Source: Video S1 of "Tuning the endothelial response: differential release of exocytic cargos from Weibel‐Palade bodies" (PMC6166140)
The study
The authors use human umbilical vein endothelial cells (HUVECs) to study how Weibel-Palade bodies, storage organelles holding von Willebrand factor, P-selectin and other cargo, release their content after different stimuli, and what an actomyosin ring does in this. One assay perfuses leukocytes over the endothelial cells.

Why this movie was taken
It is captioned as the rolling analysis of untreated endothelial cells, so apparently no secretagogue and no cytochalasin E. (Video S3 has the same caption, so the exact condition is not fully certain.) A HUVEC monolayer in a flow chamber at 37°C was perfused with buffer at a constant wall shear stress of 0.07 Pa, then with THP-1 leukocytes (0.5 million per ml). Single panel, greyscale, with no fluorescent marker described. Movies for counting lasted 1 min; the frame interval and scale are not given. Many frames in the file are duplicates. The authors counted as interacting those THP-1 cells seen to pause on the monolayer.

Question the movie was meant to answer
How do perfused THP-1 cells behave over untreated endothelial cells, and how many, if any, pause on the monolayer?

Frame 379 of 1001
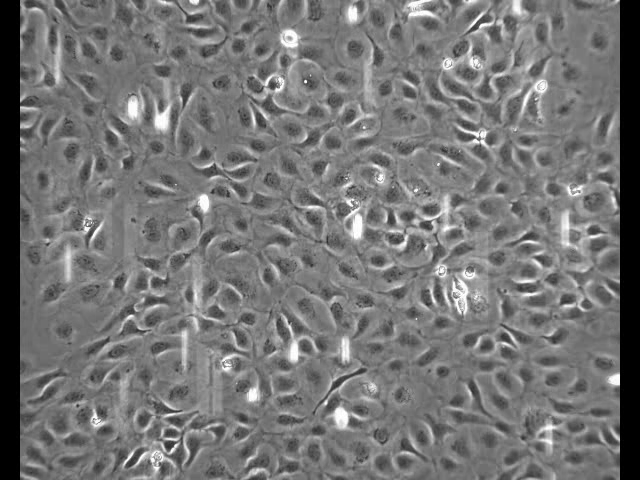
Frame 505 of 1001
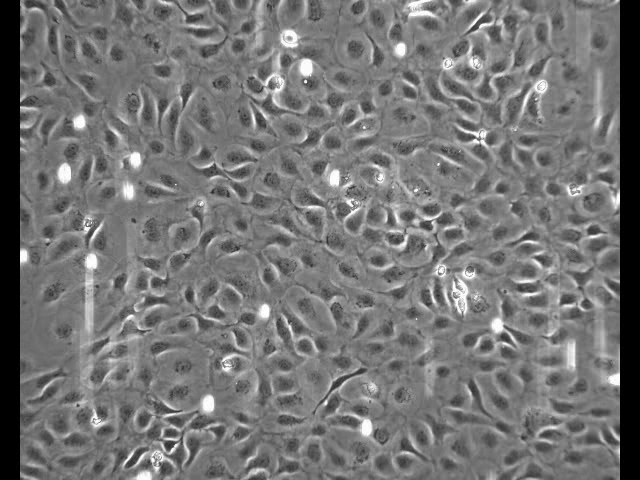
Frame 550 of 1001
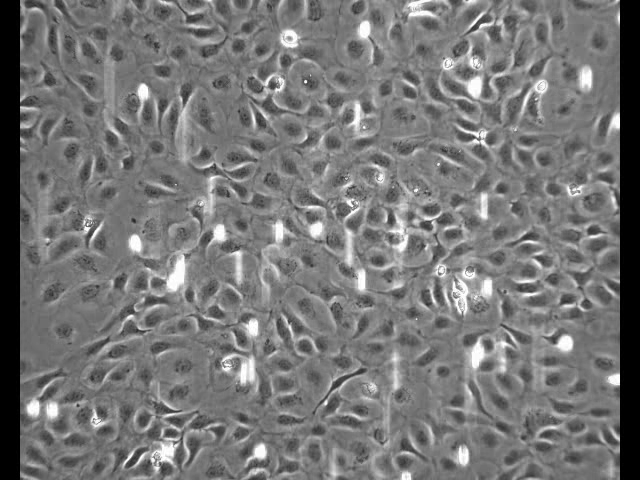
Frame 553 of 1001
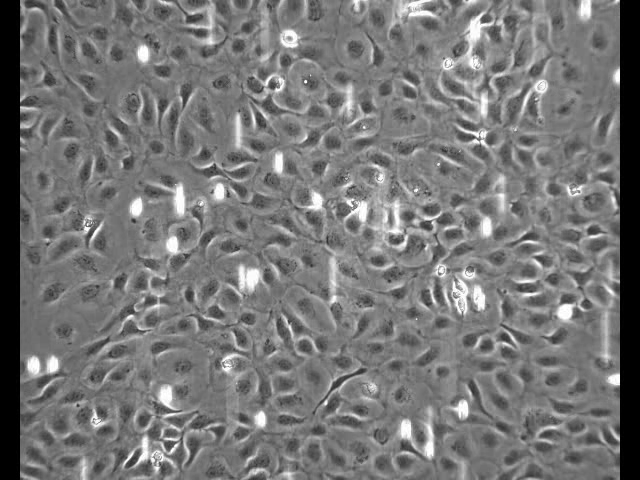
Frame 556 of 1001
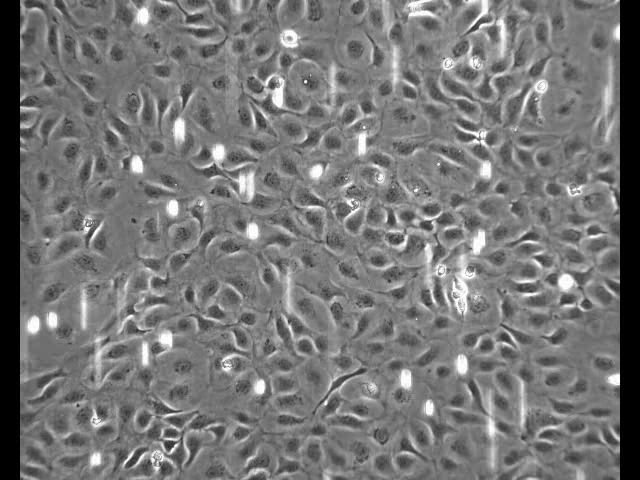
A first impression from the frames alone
Both clear THP-1 pauses occur at the same endothelial spot, about 500 frames apart. Seen: one leukocyte nearly stops here at frames 319-327. A second stops just upstream at about 829, then again at 845-853 within half a cell diameter of the first site. Other near-wall cells cross the same lane unslowed, and no comparable pause was found elsewhere. Inference: adhesiveness may be concentrated in one small patch, for example surface P-selectin from one basal Weibel-Palade body fusion, a von Willebrand factor remnant, or a HUVEC with other adhesion molecules. A raised cell acting as a bump fits equally well, and two events may coincide by chance. If baseline capture comes from rare single-cell hot spots, a count averaged over the field would hide this.

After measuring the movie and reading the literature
Two flowing white cells stalled on one spot
Over vessel-lining cells captioned as untreated, the only 2 of 417 tracked leukocytes that nearly stopped did so within about 4 pixels of each other, some 525 file frames apart, while 9 other slow leukocytes crossed the spot unslowed; the movie cannot show whether the spot is sticky, raised, or a coincidence.

The tests that would name the cause (height of the spot, inert beads, P-selectin block, surface staining) cannot be run on these files. What follows is a confirmed observation with an open mechanism, on two events.

Most THP-1 cells drift past. Of 417 tracks in S1 (broken ones joined), 2 fall below 6 px/frame, against a median near 22. Both do so at one place. The first arrives at 17 px/frame, nearly stops at (147,311) at frames 319-325, then leaves at its old speed. The second creeps about 25 px upstream at frames 829-839, stalls about 4 px from the first site at 845-853 and leaves. Raw frames agree, with no duplicates or drift.

Random placement on real slow tracks puts two stalls this close in 0.1-0.4% of draws, or up to 1.9% with a wider definition. The test is post hoc.

A sticky patch should stop some passers: 2 of 11 slow passers stalled and 9 kept 0.94-1.04 of their speed. A bump should catch the lowest riders: the 2 that stalled were the slowest of the 11. These readings are confounded. Visible lumps do brake cells (8 of 13 slow passes at one in S3, 2 of 7 at debris in S1), which also softens the first reader's claim that nothing comparable happens elsewhere. But low riders met equally bright patches 79 times and stalled in 2, brightness contrast does not mark stalls in S2 or S3, and graded slowing also occurs off lumps. I put relief at about 40%, local adhesion 33%, chance 25%.

Repetition is weak. S3 has two close pairs among 12 stalled tracks, one on a lump; significance appears at two looser cuts and vanishes at stricter ones. S2 has no excess. S3's condition is doubtful.

The paper counts pausing cells per field (Fig 1D) and does not say where. Its Figs 3 and 5 show basal surface P-selectin and rare external VWF sites without leukocytes, which makes a rare basal patch possible, not shown. Reused hotspots are known for neutrophils on inflamed endothelium (PMC9827561; PMC8437435). What remains new is two brief THP-1 stalls at one spot of one field captioned untreated.

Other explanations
1) Local adhesive patch or one sticky HUVEC, about 33%. FOR: abrupt stop, brief hold, full-speed release, 2 of 11 passers affected; surface VWF exit sites are rare in unstimulated HUVECs (near zero per cell, Fig 5D) and basal surface P-selectin is detectable (Fig 3), so rare basal patches are possible. AGAINST: no marker or blocking; n = 2; the stalled cells were also the lowest riders; 4 passers within 5 px did not stop; S3 'flat' sites have small refractile particles about 20-30 px upstream, so they are not clean flat controls.
2) Chance meeting of two baseline stalls, about 25%. FOR: n = 2, chosen after looking; no pair excess in S2 or in S3's stricter tests. AGAINST: null 0.1-1.9%.
3) Tracking or duplicate-frame artefact, under 2%: raw frames, kymographs, no duplicates.
4) Flow interruption: excluded; other cells keep speed.
5) Collision with a passing leukocyte: a fast cell passes nearby in each event; not formally tested. Cell 1 was already slowing; cell 2's creep begins as a fast streak overlaps it at f831, so a contribution there cannot be excluded, but the f845-853 stall has no such neighbour.

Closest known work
Nearest, PMC9827561 (passages read): ICAM-1-high cells in inflamed endothelium are neutrophil hotspots under flow. Same: fixed sites reused, set by single-cell differences. Differs: TNF-activated, neutrophils, firm adhesion and transmigration, molecule shown.
PMC8437435 (passages read): junctional membrane protrusions as exit hotspots; local relief marks sites, but crawling neutrophils on inflamed endothelium.
PMC4238739 (passages read): same laboratory, THP-1 on HUVEC at 0.07 Pa, P-selectin-dependent adhesion after histamine; field counts only. It used 24 frames/s; if shared here (inference) stalls last about 0.2-0.4 s.
PMC5154372 (abstract only): mosaic VWF expression in endothelium, bistable in culture.
Mundhekar and Kucik, recalled from memory, searched and not found; unverified lead.
Left as new: only two brief THP-1 stalls at one spot of a monolayer captioned untreated, cause unknown.

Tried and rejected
Dwell map as sole detector (misses cell 1). S1 and S3 as the same field: rejected, correlation about 0.05. Flow interruption, drift, duplicates: rejected. Bright surroundings as a rule for stalls: 2 of 79 low-rider encounters in S1, not upheld in S2, weak in S3. S3 as clean replication: not upheld at stricter cuts. S3 stalls (12 of 643) exceed S1 (2 of 417) and S2 (4 of 580), so its 'untreated' caption is doubtful, and S2, captioned stimulated, shows few strict stalls; neither served as a condition control. Most stalls in all movies are among slow tracks (S1 2 of 63, S3 9 of 164, S2 3 of 100 below 18 px/frame), so slowness and stalling cannot be separated.

